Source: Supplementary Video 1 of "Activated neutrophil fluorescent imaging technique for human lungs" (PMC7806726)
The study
The authors made a fluorescein-based probe, NAP, intended to report neutrophil activation, and tested it on isolated cells and then in human lungs by optical endomicroscopy. NAP carries three fluoresceins that quench each other; its fluorescence rises when human neutrophil elastase cuts its peptides and when pH rises.

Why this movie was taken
It is a laboratory time course of the probe on neutrophils isolated from healthy human blood, seeded on fibronectin, primed with cytochalasin B (10.4 µM) and given the chemotactic peptide fMLF (500 nM) after imaging began (at about 10 s in the matching figure). NAP (5 µM) was added to the well before imaging. Green is NAP (488 nm excitation, 500–530 nm detection), by laser scanning confocal with a 63x objective. Single panel, 21 frames; no clock or scale bar is seen in the frames supplied, and the frame interval is not stated. The caption does not name the condition; it is taken to be fMLF without the elastase inhibitor Sivelestat.

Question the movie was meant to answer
Does the NAP signal change after neutrophils are stimulated, and if so where, how fast and for how long?

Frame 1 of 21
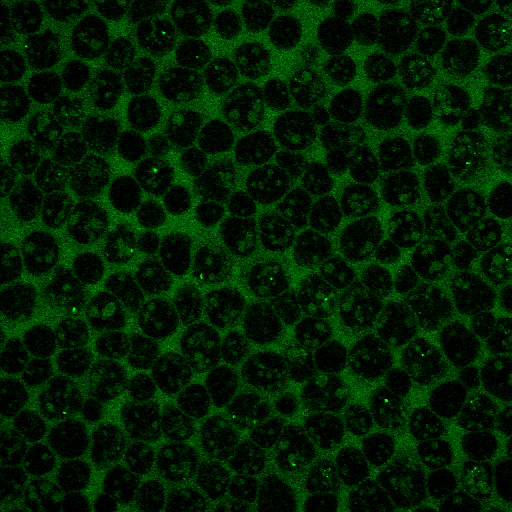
These are human blood neutrophils, crowded on fibronectin, bathed in NAP and about to be stimulated. A resting neutrophil keeps its elastase, already active, packed in acidic azurophil granules, largely separated from anything outside. fMLF normally acts through formyl peptide receptors to raise calcium and drive granules to fuse with the membrane. Azurophil granules usually need the strongest stimulation (PMC9492659); cytochalasin B blocks actin assembly, so it removes the cortical barrier and lets them release their contents. NAP should brighten where elastase cuts it, but also where pH rises, so signal alone will not separate the two.

The neutrophils look unstimulated so far. Most are rounded and dark inside, as expected if the intact plasma membrane excludes the probe, while uncleaved, incompletely quenched NAP probably accounts for the faint glow of the medium between them. Many cells nevertheless hold small rounded compartments, from about half as bright as that medium to equally bright. These are probably vacuoles or membrane infoldings containing extracellular fluid, though faint staining of nuclear lobes cannot be excluded without a DNA marker. A few cells carry much brighter puncta, perhaps early probe activation in single compartments, or probe aggregates. That heterogeneity is the baseline against which any response to fMLF must be judged.

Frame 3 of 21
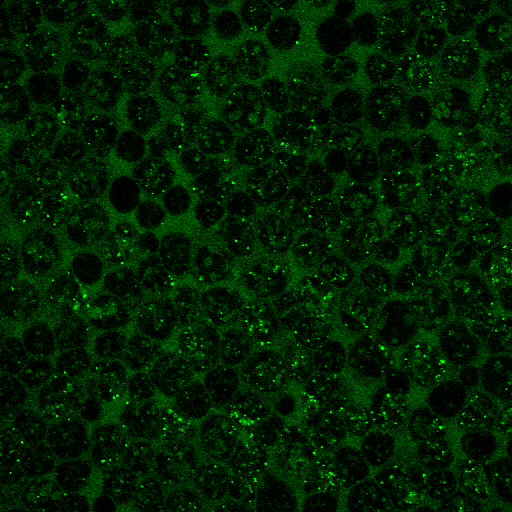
The neutrophils have now responded, probably by degranulating. They still looked at rest one frame earlier, and a marker drawn on that frame probably flags the fMLF addition. Within a single frame interval, small bright NAP puncta have appeared in about two thirds of the cells, scattered through their profiles rather than gathered at the borders. This speed suits fusion of ready-made granules better than synthesis of new enzyme. As granules open to the outside or into membrane infoldings, NAP probably meets concentrated elastase there while the acidic interior is neutralised, so both could brighten it. Trapping of probe on released granule contents or rapid uptake could add to the puncta.

The medium has not brightened; in most gaps it is dimmer, on average by about a fifth, so the activated signal is still local. Some smooth, rounded cells remain dark, so they are slow, unresponsive, or perhaps not neutrophils. Cell outlines are also less distinct, and most of the pale compartments seen before have dropped out of view. Membrane remodelling could do this, but a focus shift at the addition would explain the blurring and the lost compartments and might also expose some puncta, while added fluid could dilute the medium.

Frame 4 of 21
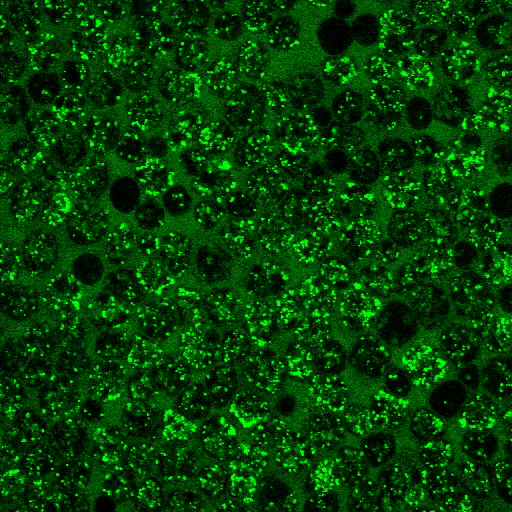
The neutrophils are now in the steep phase of the response. Across most cells NAP puncta have become about three times as numerous, as well as larger and brighter, within one frame interval, probably because many more granules are fusing and exposing elastase to probe. Some puncta have merged into clumps and partial rings around darker cell interiors. With the related drug cytochalasin D, fMLF-stimulated neutrophils form large internal vacuoles, attributed to granules fusing with one another before reaching the surface (PMC5504967); similar compartments here would hold enzyme and cleaved probe together, and neutralised pH there would add to the signal.

Several smooth cells that were dark one frame ago now carry puncta, so some were merely slow. A few neighbours remain almost empty, which argues against indiscriminate probe entry. These dark cells keep their positions and outlines, making a focus shift an unlikely explanation for the whole rise. The medium is about a third brighter than one frame ago but only about a tenth brighter than before stimulation, so much of this is recovery from a dip. Product is still mostly retained at cells, perhaps partly because cationic elastase binds anionic plasma membranes while staying active (PMC6594253).

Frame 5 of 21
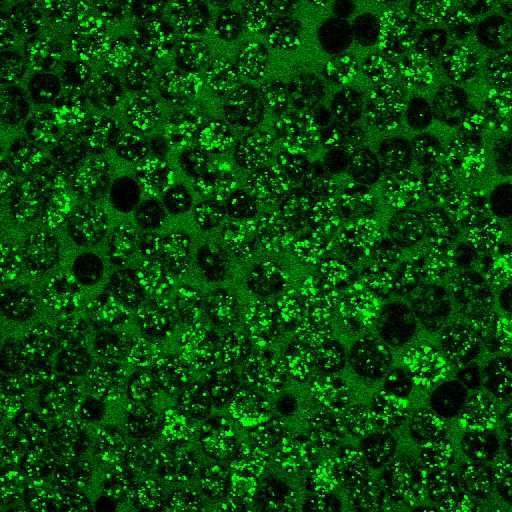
The neutrophils are still responding, but the burst seems to be slowing: the gain in NAP puncta is below a tenth, against a threefold rise over the previous interval, probably because the most readily fused granules have already opened. Puncta are no larger on average, though a few cells gather signal into dense clumps, one of them as a bright crescent at its border, as expected if granules there keep fusing with one another or into shared membrane infoldings. Between puncta, responding cells are dimmer than the medium but much hazier than before stimulation, whereas the empty cells are still almost black. Unresolved or out-of-focus compartments probably supply the haze, so activated probe need not have entered the cytosol, but some leakage cannot be excluded.

Many responding cells again show clear, rounded outlines. They may be rounding up without an actin cortex to hold them spread, but a small focus shift could also reveal these profiles, making the earlier blurring weak evidence for membrane remodelling. A few patches have dimmed or moved, perhaps as product diffuses away or leaves the focal plane. The emptiest cells remain unresponsive. The medium has brightened by about a tenth, so a little product may be escaping, while most of the detectable gain is still cell-associated.

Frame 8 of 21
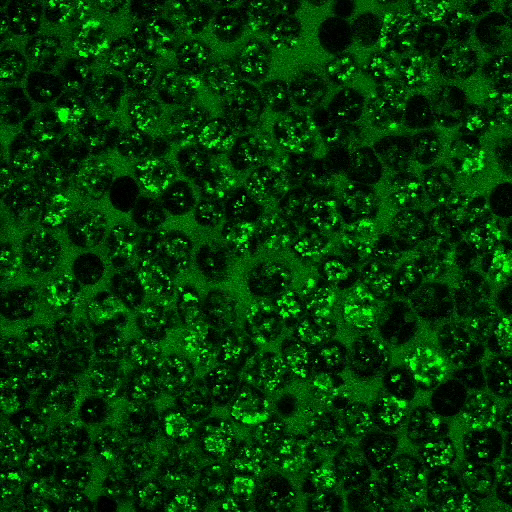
The neutrophils now show less NAP signal than at frame 5, the brightest frame so far, because puncta go out of view faster than new ones appear. Their number has fallen by nearly half over three frames, progressively across most cells, while the survivors are slightly larger and lie in clumps and partial rings, often inside a dark peripheral rim. Continued fusion of granules and infoldings could account for the clumps; one scattered patch condensed into a single compact body. The fall has several possible causes. Spent granules may lose small cleaved products into a large well volume, fluorescein may bleach, or puncta may leave the plane as cells round up or focus drifts. The medium dims slightly, so no bulk release is visible, but nothing here singles out one cause.

Loss is uneven: some cells keep dense clumps, and the one with a bright crescent at its border still holds it, so certain compartments retain product or still generate it. The rims may be cytoplasm cleared of granules, or an effect of focus. Most of the emptiest cells stay black and so still exclude probe. One exception, the smaller of two touching dark cells, has begun to fill evenly, from about a tenth to a quarter of the brightness of the medium, while its partner stays black. Its membrane may be becoming permeable, though light from outside the focal plane could add to this.

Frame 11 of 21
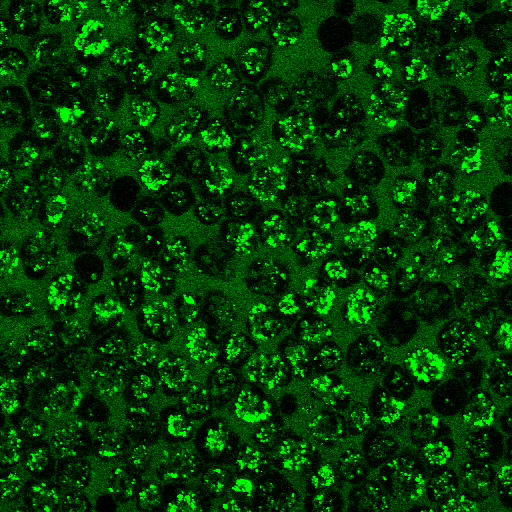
The neutrophils still hold a large store of activated NAP, so the earlier decline was not a simple emptying of spent granules. Puncta kept dimming and blurring for two more frames, then across most responding cells they became abruptly brighter and sharper within a single interval, recovering about three quarters of the area they covered at frame 5. Many reappear as coarse clumps in the same cells, often as partial rings around a dark centre, probably granule-derived compartments surrounding the nucleus.

A second synchronous wave of granule opening is possible, but cell outlines sharpen too, so refocusing after drift probably explains much of the jump. The medium darkens by about an eighth, which argues against a simple rise in laser power or gain. Much of the earlier fading was therefore probably loss of focus rather than loss of product. Frame 5 remains the brightest overall, but the moment of the true peak is uncertain.

Most of the emptiest cells stay black and so still exclude probe, with two exceptions. The partly filled cell beside its black partner holds at about a third of the brightness of the medium. Elsewhere a small dark cell wedged among responders is replaced by medium within this one interval; it may have lysed or detached, or the change of focus may have moved it out of the plane. Retention in fused granules or infoldings fits the persistent signal, but elastase cleavage and raised pH remain unseparated.

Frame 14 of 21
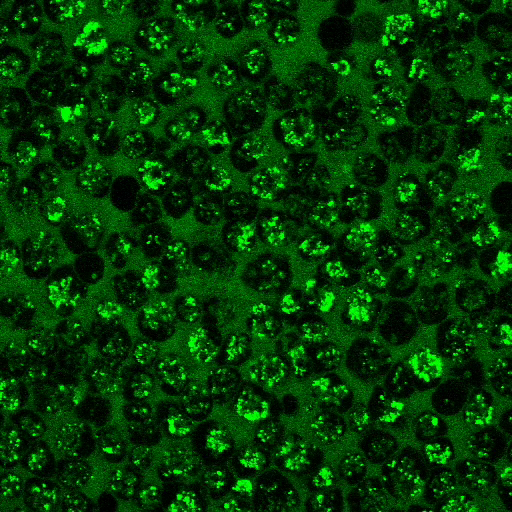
The neutrophils have moved into a slow, retained phase: activated NAP persists in the same cells, with fine puncta dimming gradually and no obvious new burst. The brightest cells keep their dense clumps, so release and activation seem to have slowed while much of the product stays trapped, probably in fused granules or membrane infoldings. Those compartments still rearrange. One strongly labelled cell began as a ring of clumps around a dark centre and now holds a more compact mass to one side, while its neighbour's signal has condensed. Further fusion or movement around the nucleus could do this, as could the cell turning.

Many cells now show a clearer dark rim outside their puncta, suggesting rounding or granule-free peripheral cytoplasm. A slightly different focal plane would look similar and could also account for some of the dimming, as could bleaching or slow product loss. The medium only regains the level it had before the last jump. Most of the emptiest cells remain black and so still exclude probe, but the partly filled one beside its black partner goes on brightening evenly, from about 30% to nearly 40% of the medium. That slow, even filling suits a leaky membrane better than granule opening, which gives puncta.

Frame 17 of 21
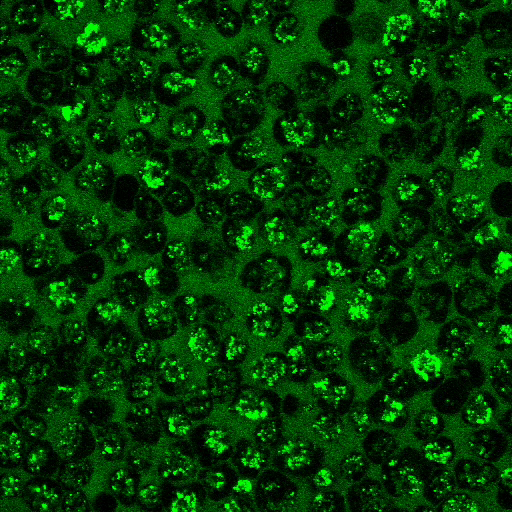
The neutrophils are holding their activated NAP rather than visibly making much more. The same cells keep the same clumps throughout, with only slight dimming and resharpening that is no larger than frame-to-frame variation, so new release and product loss are probably both slow, or roughly balanced. A strongly labelled ring stays open around its dark centre, as expected if granule-derived compartments are arranged around the nucleus, while one nearby patch continues to contract into a tighter mass.

Cell shape changes more than signal. Dark rims widen around many puncta, and a smooth, empty cell goes from round to notched where its neighbours meet it. With actin assembly blocked, this is probably passive deformation as neighbours round up, swell or shift, though focal drift could widen the rims. That cell stays black while deforming, so its membrane still excludes probe. By contrast, the cell filling beside its own black partner reaches about half the brightness of the medium, its outline still visible, so it is probably admitting more probe. The medium remains much the same, giving no sign of bulk product release.

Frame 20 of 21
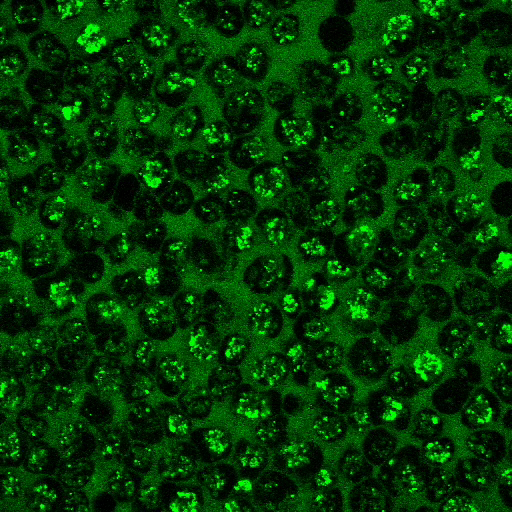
The neutrophils remain in the retained phase: they keep activated NAP in the same compartments, with slight dimming and no new burst. The densest clumps persist in the same cells, so their contents are probably trapped in fused granules or infoldings, perhaps helped by cationic elastase binding to membranes. Fainter puncta shift or fade in some cells, which slow product loss, bleaching or focus could explain.

Those compartments are still mobile. One strongly labelled ring, open at the start of this interval, partly fills in as clumps gather toward one side, while another keeps its dark centre. Fusion, movement around the nucleus or a turning cell would each fit.

Dark rims and cell outlines become clearer, and the smooth empty cell is pinched further between neighbours yet still excludes probe. The slowly filling cell instead jumps in the last frame from just over half to about three quarters of the brightness of the medium and loses its outline. It has probably become freely permeable or ruptured, though it could have left the focal plane. Overall, the response is quick to start and persists to this frame, mostly at cells; attributing it to elastase rather than pH needs the Sivelestat comparison.

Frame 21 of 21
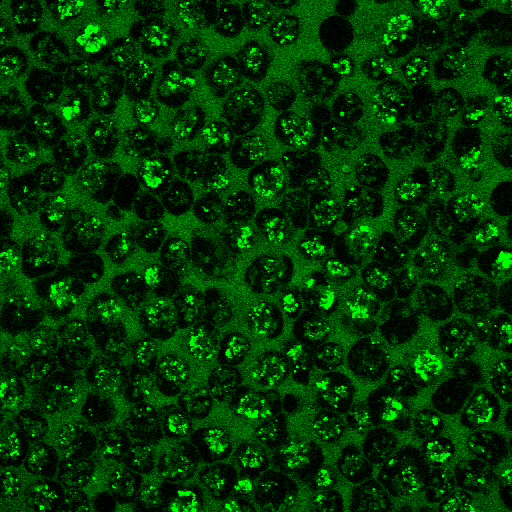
The neutrophils end the movie still holding their activated NAP. The same cells keep the same clumps, with differences no larger than ordinary frame-to-frame variation, so neither a new burst of granule release nor an abrupt loss of product is visible. A strongly labelled cell's clumps still form an open ring around a dark centre, probably fused granules or infoldings beside the nucleus.

One mostly empty cell keeps its rounded compartment, unchanged at about three quarters of the brightness of the medium. That fits a vacuole or infolding of extracellular fluid better than an active, elastase-rich compartment. The smooth dark cell pinched between neighbours changes outline slightly and still excludes probe. A small dark profile beside it becomes distinct, perhaps a bleb or another cell entering focus. The filled cell stays near three quarters of the medium with no clear outline, so its change was not a flicker, while its touching partner is still black.

Persistent fluorescence need not mean continuing elastase activity: already cleaved, trapped probe would stay bright.

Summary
Neutrophils store active elastase in acidic azurophil granules. fMLF normally triggers granule fusion through formyl peptide receptors and calcium, and cytochalasin B removes the actin barrier. Opened granules can then expose NAP to elastase and a higher pH.

At frame 1 most cells were dark inside, with a few puncta. They still looked at rest at frame 2, where a drawn marker probably flags fMLF, added at about 10 s in the matching figure. NAP puncta appeared in about two thirds of cells by frame 3, as outlines blurred, then tripled in number by frame 4, with a small gain to frame 5, the brightest frame. The area they covered halved by frame 10 and regained about three quarters of its frame 5 value at frame 11 as outlines sharpened, so focus probably contributed to both changes. From frames 14 to 21 clumps persisted with slow dimming, probably product trapped in fused granules or membrane infoldings. The frame interval is unknown; the marker would suggest about 10 s if this recording matches the figure, which is unverified.

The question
Partly. NAP signal clearly rises after stimulation, in puncta within or at most cells; frames 1 to 4 show it best. The onset takes about one frame interval after the probable addition, and signal remains at frame 21. The medium dips at frames 3 and 11 and ends only about 15% above its starting level, so the activated signal is mainly cell-associated.

The rate in seconds, true peak and total duration remain unknown, because focus changed and the movie ends while cells are bright. Persistence may reflect trapped cleaved probe rather than continuing activity. The paper's other two movies are endomicroscopy of tissue, not controls for this one. Without Sivelestat, unstimulated and pH controls, this movie cannot attribute the rise to fMLF, elastase or pH individually.

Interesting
First, responding cells show many fine puncta at frame 4 but clumps or partial rings inside dark rims from frames 11 to 21. Granules may fuse with one another and collect around the nucleus. Average puncta are only about a third larger by frame 14 and shrink again later, and focus changed, so I am only moderately sure of the coarsening and less of its cause. Z-stacks with granule, membrane and DNA markers would test it.

Second, a few smooth cells stay nearly empty while neighbours fill. They may be poorly primed neutrophils or other leukocytes. The difference is clear, identity is not. CD66b, CD16 and Siglec-8 staining with calcium imaging would help.

Third, one of two touching dark cells fills evenly and slowly, from about a tenth of the medium at frame 5 to a third by frame 10, half by frame 17 and three quarters at frames 20 and 21, when its outline is lost; its partner stays black. Even filling inside a visible outline favours a leaking membrane. Another dark cell is replaced by medium in a single step at frame 11, together with the focus change, so that one is less certain. With two cells, confidence is low. A membrane-impermeant DNA dye and z-stacks would separate leakage from leaving the plane.

